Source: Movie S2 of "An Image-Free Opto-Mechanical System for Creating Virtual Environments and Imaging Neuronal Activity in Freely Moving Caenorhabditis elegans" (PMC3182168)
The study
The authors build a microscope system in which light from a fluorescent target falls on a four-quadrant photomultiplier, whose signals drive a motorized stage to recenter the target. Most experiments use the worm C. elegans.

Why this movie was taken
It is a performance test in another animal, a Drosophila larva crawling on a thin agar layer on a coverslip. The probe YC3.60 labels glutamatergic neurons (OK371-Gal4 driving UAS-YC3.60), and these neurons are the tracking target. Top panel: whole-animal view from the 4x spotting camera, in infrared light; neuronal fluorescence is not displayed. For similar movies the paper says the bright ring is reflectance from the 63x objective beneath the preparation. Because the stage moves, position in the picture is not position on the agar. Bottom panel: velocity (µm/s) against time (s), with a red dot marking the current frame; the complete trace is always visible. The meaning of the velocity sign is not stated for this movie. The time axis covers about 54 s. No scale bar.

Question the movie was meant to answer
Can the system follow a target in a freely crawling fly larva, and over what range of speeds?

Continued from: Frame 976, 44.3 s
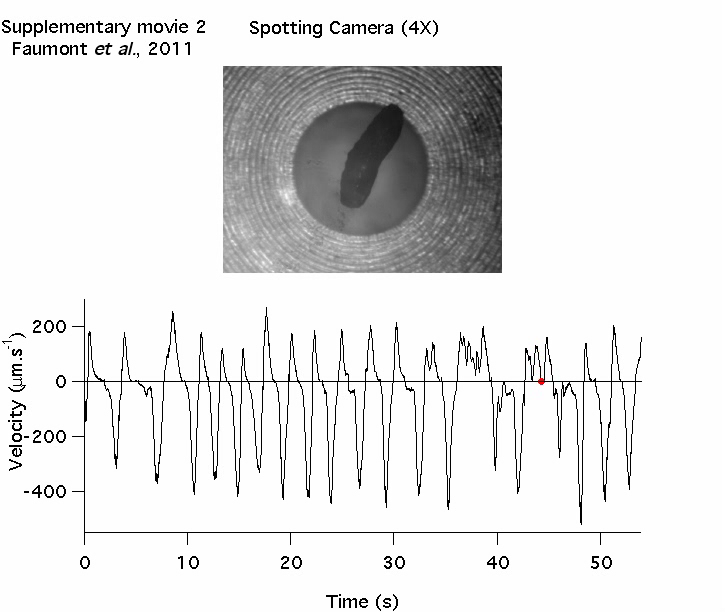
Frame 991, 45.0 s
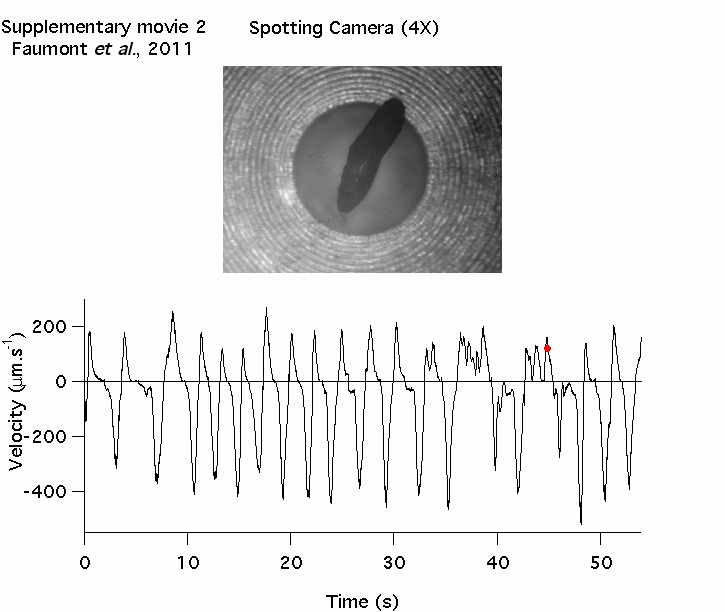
The larva makes another probe with its tapered end, producing a third positive pulse before any new surge. The blunt end narrows to a point and lengthens from about 44.4 to 44.6 s, and marks on the agar begin slipping toward the broad end in the same moments. The target therefore moves headward together with the tip. The plotted velocity trails this by about 0.1 to 0.2 s, reaching about +160 µm/s at 44.9 s and +120 µm/s now. As the tip's segments relax and fill with displaced fluid, the nerve cord is probably carried or pulled along with little delay.

The broad tip shifts away from the target by at least as much as the marks do, while narrowing into a knob. It may be holding its place on the agar as the body stretches from it, with some extension of its own, so my earlier reading of such knobbing as a purely active reach is less secure here. The target stays tracked.

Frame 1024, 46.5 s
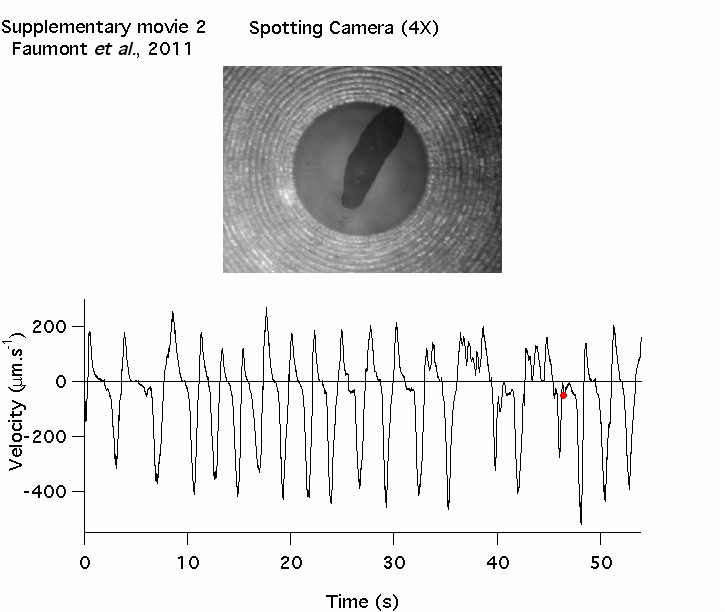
The larva ends its probing and makes a brief, weak surge, a partial stride rather than a full return to crawling. The tapered end blunts and draws in by about 45.8 s as the agar begins to slide toward it, and the broad end follows, drawn toward the target until about 46.1 s. The plotted surge, slightly behind the body's movement, peaks near −280 µm/s at about 46.1 s, some 4 s after the last one, and fades to about −50 µm/s. The weak surge after the reach near 39 s was similar, so probing probably leaves the next wave delayed and under-recruited, though incomplete relaxation beforehand could also limit it.

Marks on the agar shift toward the tapered end, and the broad tip shifts the same way somewhat farther. That tip is therefore not reaching back over the agar; it slips a little toward the head as the body shortens, which may be why this stride gains little ground. The tapered end narrows again by 46.3 s, but the body stays compact and no positive pulse follows, so tip narrowing alone does not drive the reversal. Tracking holds.

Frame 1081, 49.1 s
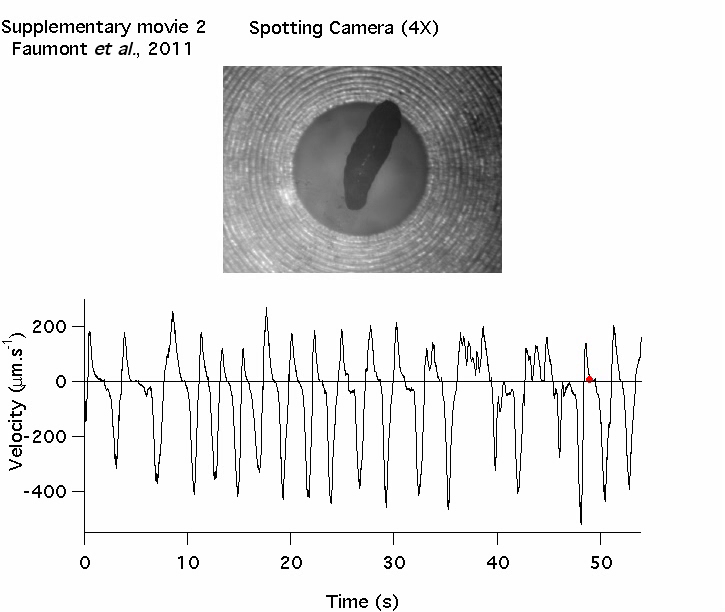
The larva returns to full crawling with its strongest surge of the run, a straight backward stride with no sweep afterward. It creeps at about −15 to −40 µm/s until 47.4 s, then surges to a plotted peak near −520 µm/s about 2 s after the weak one. Any under-recruitment after probing was therefore brief, and the motor circuit probably now recruits the segments more fully.

The tapered end draws in first, while the broad end is a narrow knob at 47.8 s, and the agar slides fastest near 47.9 s. By 48.2 s the tapered end has re-extended, the broad end has rounded and drawn in, and the agar is nearly still, although the plotted velocity, which trails the body here by about 0.3 s, still reads about −485 µm/s. This again fits a tapered-to-broad wave, with the head end already relaxing as the tail end contracts.

The target then reverses to about +140 µm/s with the body nearly straight, so the positive pulse needs neither hook nor long reach, favouring recoil or flow as segments relax. The coupling of sweeps to stride endings is optional rather than fixed. Near zero velocity at 49.1 s, the body has re-lengthened and the target is still held, even after the fastest surge.

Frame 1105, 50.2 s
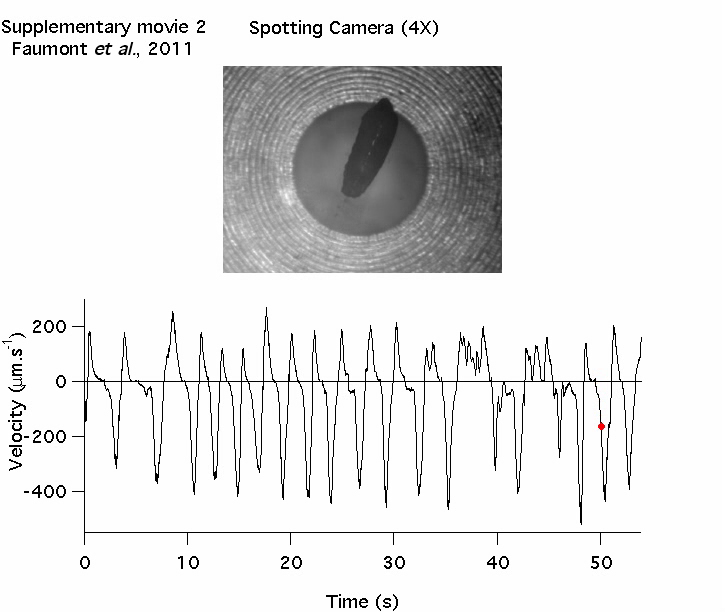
The larva ends its brief pause and launches another backward stride. Until 49.6 s the target is almost still and the body stays long; the agar then begins to creep, and the tapered end draws in from about 49.9 s, leaving agar marks just beyond its tip. By 50.2 s that end is close to its shortest, so the surge is well under way even though the plotted velocity, about 0.2 s behind the body here, reads only −165 µm/s. Contraction probably starts at the head end and pulls the nerve cord toward the tail.

The broad end starts narrowing before this, by about 49.6 s, and forms a distinct knob by 50.2 s. Its tip keeps its full distance from the target until about 50.0 s although the target is already creeping toward it, so the tip is probably moving back over the agar, not merely anchored. In other studies of forward crawling, most of the body's mass moves in a pistoning phase, when the tail contracts as the head extends (PMC10409504). Here the tail end extends as the head end contracts, which looks like the mirror image of that piston and suits backward crawling. Tracking holds.

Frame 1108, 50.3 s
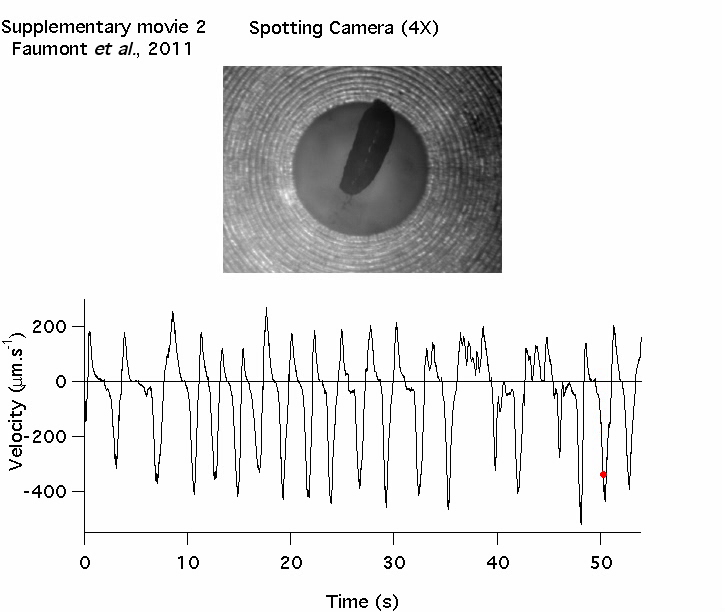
The larva's surge is near its height as contraction probably passes from the head end into more posterior segments. The plotted velocity goes from about −165 to −340 µm/s in little over a tenth of a second, but it trails the body, whose tapered end is already at about its shortest. Streaks on the agar show more clearly just behind that tip, as it withdraws from the patch it covered.

The broad tip has begun to come closer to the target, while its knob looks smaller and shifts sideways. Its reach has probably ended, and it either holds its place or moves only slowly over the agar as the target catches up. The slight sideways shift could be a weak asymmetry in contraction, or the nerve cord moving inside the body wall, and is too small to call a turn. Tracking holds through the surge.

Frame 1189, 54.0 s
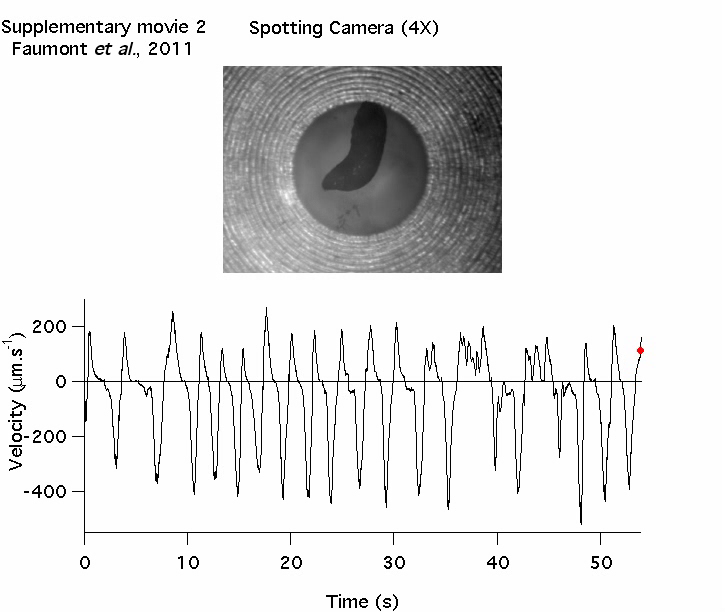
The larva completes two strides 2.4 s apart and brings back the end-of-stride sweep, this time switching sides. As the first surge fades at 50.9 s, the tapered end narrows and angles slightly to one side. It stays mildly curved while the body lengthens through a peak near +200 µm/s.

By about 52.7 s the tapered end is blunt and drawn in at about −310 µm/s, while the broad end is still knobbed. By 53.2 s the broad end has rounded and the compact tapered end hooks the other way, then reaches out by 54.0 s at about +110 µm/s. This again fits a tapered-to-broad wave, with one-sided contraction probably bending segments before they relax and refill.

The agar patch recedes during the second surge, so travel remains broad-end-first. The target's place near the tapered end, the order of contraction and the sweeps all point to a larva crawling backward with its head trailing, though the mouth hooks are never resolved. The target remains over the objective to the end, despite turns and swings from about −520 to +270 µm/s over the run, which supports successful tracking across that range.

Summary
The larva very probably crawls backward for the whole run, by rhythmic contraction of body-wall muscles driven by glutamatergic motor neurons. YC3.60 in these neurons serves only as a tracking beacon. Agar marks show net travel broad end first, about 2.7 mm by the trace, or roughly two body lengths. The target lies about a third of the body length from the tapered tip, which suits the ventral nerve cord and makes that end the head. In a typical stride the tapered end shortens, the target surges at about −300 to −520 µm/s, the broad end is drawn in a few tenths of a second later, and the body re-extends during a smaller positive pulse. This order fits a head-to-tail wave, as in backward crawling in other studies (PMC11265794).

Strides came about 4 s apart at first, then about every 2 to 2.8 s from 10 to 29 s. The head end often bent sideways after a surge, sometimes switching sides. Deep reaching at 36–39 s and repeated probing at 43–45 s carried the target headward and delayed the next surges, which were weak (near 39.8 and 46.1 s). Full strides returned at 42 and 48 s, and the larva was still crawling at 54 s. Mouth hooks and spiracles are not resolved, so head identity is inferred.

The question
The movie answers this partly, though strongly for whether the larva can be followed. The larva stays over the objective throughout, while agar patches move past it (19.5, 30.1 and 54.0 s) and it bends and reaches (30.1, 45.0 s). The velocity trace runs unbroken through about 19 surges, from near zero to about −520 µm/s at 48.1 s and +270 µm/s at 17.7 s, with reversals within a second. Movement of the agar in the pictures rises and falls with the trace, so the plotted velocity reflects real travel, although the plot trails the picture by about 0.1 s early and 0.2 to 0.3 s late. The system therefore follows speeds up to roughly 500 µm/s. Neuronal fluorescence and tracking error are not displayed, so precise centering cannot be checked. No tracking failure is seen, so the upper limit is unknown.

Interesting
1. Backward crawling is sustained for 54 s, with the trailing head sweeping between strides. Backward waves are rare in normal larval behaviour (PMC11265794), but blue light can evoke them (PMC7605633), so the excitation light may be driving this. I am sure of the travel direction, fairly sure of head identity and unsure of the cause. Imaging mouth hooks and spiracles would settle identity; varying light intensity would test the cause.

2. The target reverses after nearly every surge, even without a hook (48.6 s), and moves toward the head as that end reaches. Tissue recoil or fluid flow may slide the nerve cord inside the body; in other recordings the larval brain moves out of step with the body's outside (PMC10303936). The reversal is clear in both trace and agar, but its mechanism is a guess. Imaging the cord together with cuticle landmarks would separate internal sliding from whole-body movement.

3. Long reaching or probing precedes delayed, weak surges (39.8, 46.1 s), whereas brief sweeps mostly fit within the rhythm. Reorienting circuits may suppress wave initiation, or incomplete re-extension may limit the stride. With only two cases, confidence is low. Calcium imaging of motor neurons in many sweeps, with segment lengths measured, could distinguish these.

